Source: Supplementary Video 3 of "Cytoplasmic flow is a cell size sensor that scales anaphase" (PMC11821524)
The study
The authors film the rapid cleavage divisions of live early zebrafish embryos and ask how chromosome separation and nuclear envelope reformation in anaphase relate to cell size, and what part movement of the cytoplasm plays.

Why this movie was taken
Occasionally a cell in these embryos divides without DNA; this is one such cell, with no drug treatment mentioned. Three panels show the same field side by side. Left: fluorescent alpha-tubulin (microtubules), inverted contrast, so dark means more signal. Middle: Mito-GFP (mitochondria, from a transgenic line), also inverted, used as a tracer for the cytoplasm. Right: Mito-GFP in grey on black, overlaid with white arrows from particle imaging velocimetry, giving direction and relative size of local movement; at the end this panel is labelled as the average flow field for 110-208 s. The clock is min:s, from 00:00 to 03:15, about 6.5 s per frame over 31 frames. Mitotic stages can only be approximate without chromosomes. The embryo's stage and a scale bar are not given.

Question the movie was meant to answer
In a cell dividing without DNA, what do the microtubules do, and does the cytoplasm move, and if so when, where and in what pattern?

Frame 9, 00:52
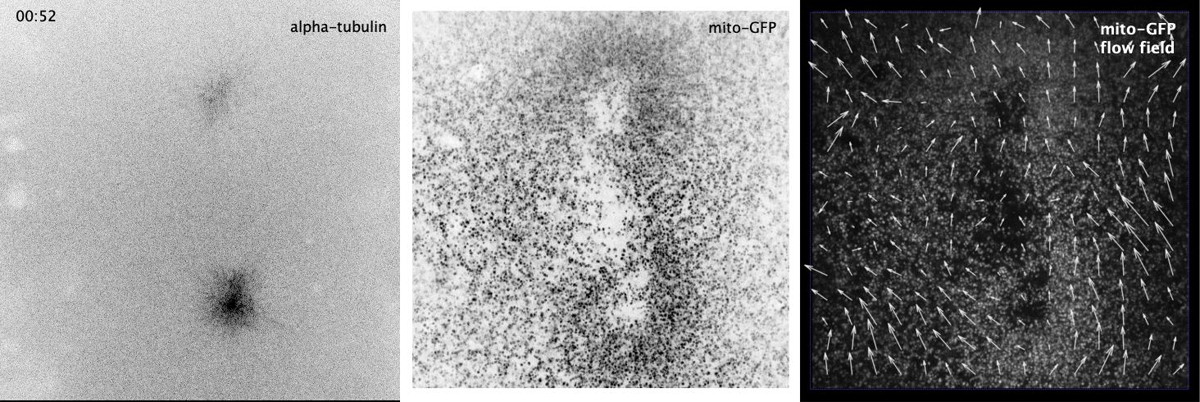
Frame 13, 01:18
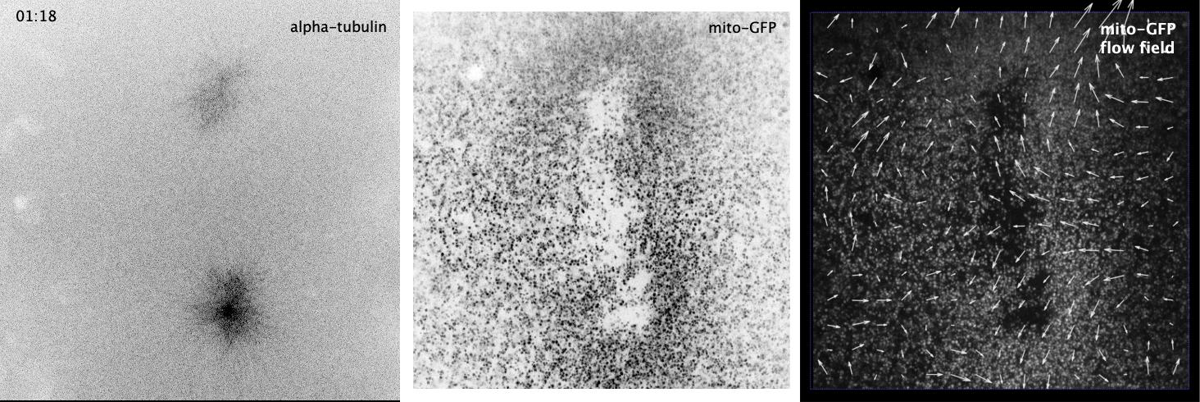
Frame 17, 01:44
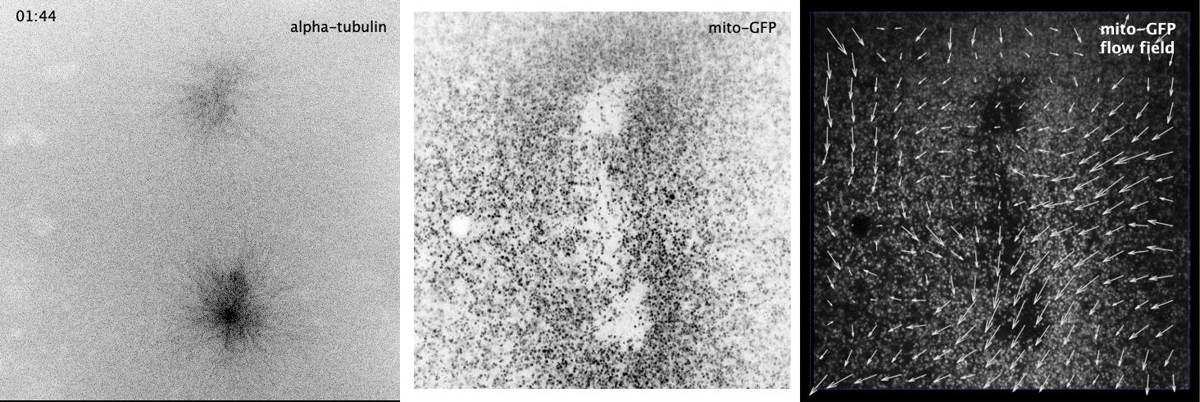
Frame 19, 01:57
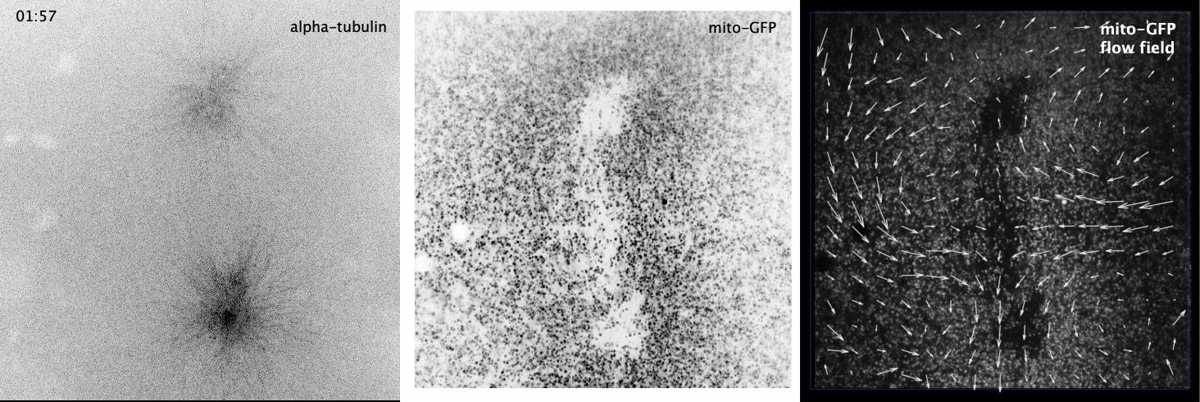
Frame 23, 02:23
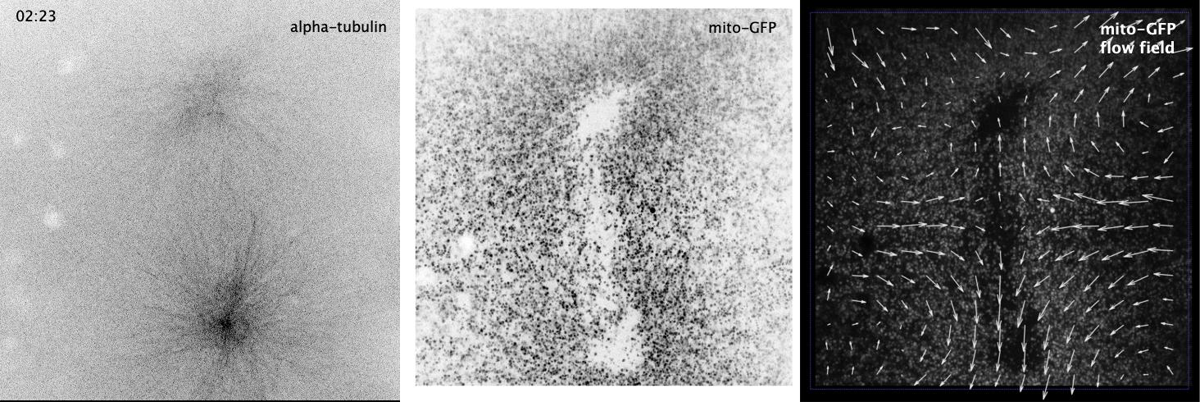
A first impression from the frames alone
A second mitochondria-free patch appears beside the lower aster centre, where a dense microtubule tuft later stands. Frames: around 00:45-00:52 a separate clear patch opens slightly inward and oblique to the patch at the lower centre. The two merge by about 01:31 into one slanted wedge. From about 01:24, and clearly at 02:16-02:42, tubulin shows a secondary dense tuft pointing in the same oblique direction; the upper aster shows no equivalent. Knowledge: centrosomes duplicate and separate around mitotic exit in cleavage cycles, and membrane gathers at asters. Inference: the patch and tuft could be one structure, such as a membrane mass that holds microtubules, a half-spindle remnant built without chromatin, or a precociously separating daughter centrosome. It begins before organised flow, so flow alone is unlikely to have made it.

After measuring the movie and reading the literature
Two-lobed aster in a video with unsynchronised panels
In one fish embryo cell dividing without DNA, a second mitochondria-free spot opens over a side clump of microtubules at one of its two asters, and the apparent order of events is unreliable because the video's two panels appear to run about a minute out of step.

What could not be tested comes first: this movie has no centriole, ER or DNA marker and no z-stack, so the cause of what follows is inference. The count is one aster of two, in one cell.

A zebrafish cell that divides without DNA builds two asters and no spindle. The first reader saw a second mitochondria-free patch open beside the lower aster centre, and a microtubule tuft stand there later.

The patch is real. It opens in frames 9-11, roughly 8-9 um from the first, and fuses with it by 15-17. Corrected for local density, it exceeds same-size reference windows in 7 of 7 frames 11-17; uncorrected, its radius does not. The tuft is real: it points to 75 deg in 25 of 25 frames 7-31, with a distinct second maximum in 8 of 9 frames 17-25.

The stated order is not supported. A pale vesicle traces the same path in both panels only if tubulin frame k+9 is paired with mito frame k (1.3 px residual, 10.4 without shift), and the surrounding strip correlates best at lags 8-10. The asters themselves give weaker and different answers: 7 for the lower, a flat curve peaking at 2 for the upper. I put desynchronisation of about 58 s at 85%. Fig. 2g looks correctly paired by eye.

After correction, the void is brightest in the tuft's direction in 9 of 9 mito frames 8-16, and the distinct second focus appears together with the patch. Diffuse tubulin asymmetry is older: it is there from the first frames. The upper aster is not round either; it is elongated up to a ratio of 2.05, though without a second focus.

Patch and tuft are therefore probably one side lobe of the aster centre (80%). Early, unequal centrosome splitting (40%) and lopsided pericentriolar material (38%) explain it almost equally well. For splitting, the one measurable DNA-free aster of Video 2 becomes two separating foci, and medaka centrosomes often separate along the division axis. Against it, the second focus here is dim, stays put and fades, and Video 2 shows a single void, not a two-lobed one.

Mitochondria-free asters and centrosome separation without chromosomes are known; achromosomal fish cells with two centrosomes are too. What is left is a modest single case, plus a practical warning about comparing the panels of this video frame by frame.

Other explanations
(a) Lopsided pericentriolar or microtubule material around one centrosome, about 38%. For: asymmetry from frame 1, one bright core throughout, transient second focus, upper aster elongated along a similar line. Against: does not by itself give a discrete focus. (b) ER or other membrane mass that excludes mitochondria and holds microtubules, about 12%; untested, no marker. (c) Half-spindle remnant or residual chromatin, about 6%. For: inner side of the aster. Against: no spindle; the upper elongation points up-right, not at its partner; the paper calls the cell DNA-free, although this movie has no DNA channel. (d) Large vesicle crossing the plane, about 4%. Against: vesicles are pale in tubulin, this site is tubulin-rich. On timing: panel desynchronisation about 85%; the rival is that the vesicle is not the same object or the planes differ. It rests on one vesicle plus the strip correlation around it, which are not fully independent; aster measures gave lags 7 and 2. Which panel carries the correct clock is unknown.

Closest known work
Nearest: PMC10834446 (medaka; opened, passages). Achromosomal blastomeres (n>10) enter mitosis with two centrosomes and no spindle; in normal cells centrosomes duplicate after segregation and separate across or along the division axis. Left as new: a side lobe at a DNA-free aster that excludes mitochondria, seen at 6.5 s intervals, in 1 aster. PMC10627822 (enucleated C. elegans; opened, passages): centrosomes duplicate and separate without chromosomes; other species, no organelle exclusion in the passages read. PMC11821524 (source; opened): aster areas free of mitochondria in controls. PMC7759381 (Xenopus extract; abstract only): organelles move with asters.

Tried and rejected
Single void threshold at 35% of median: too strict, missed visible patches before frame 14. Whole-field cross-correlation at zero lag: no stable positive registration. Overlay at lag 0 with a shift fitted by eye: overlap drifted apart with time, superseded by a check. Raw empty-circle radius: not above the reference. Upper-aster correlation: does not locate a lag. Video 2 peak finding before frame 40: secondary peaks are near noise. Duplicate frames: none. Not run, no calls left: peak test at other angles, further vesicles for the lag, and the void shape in Video 2 measured rather than viewed.

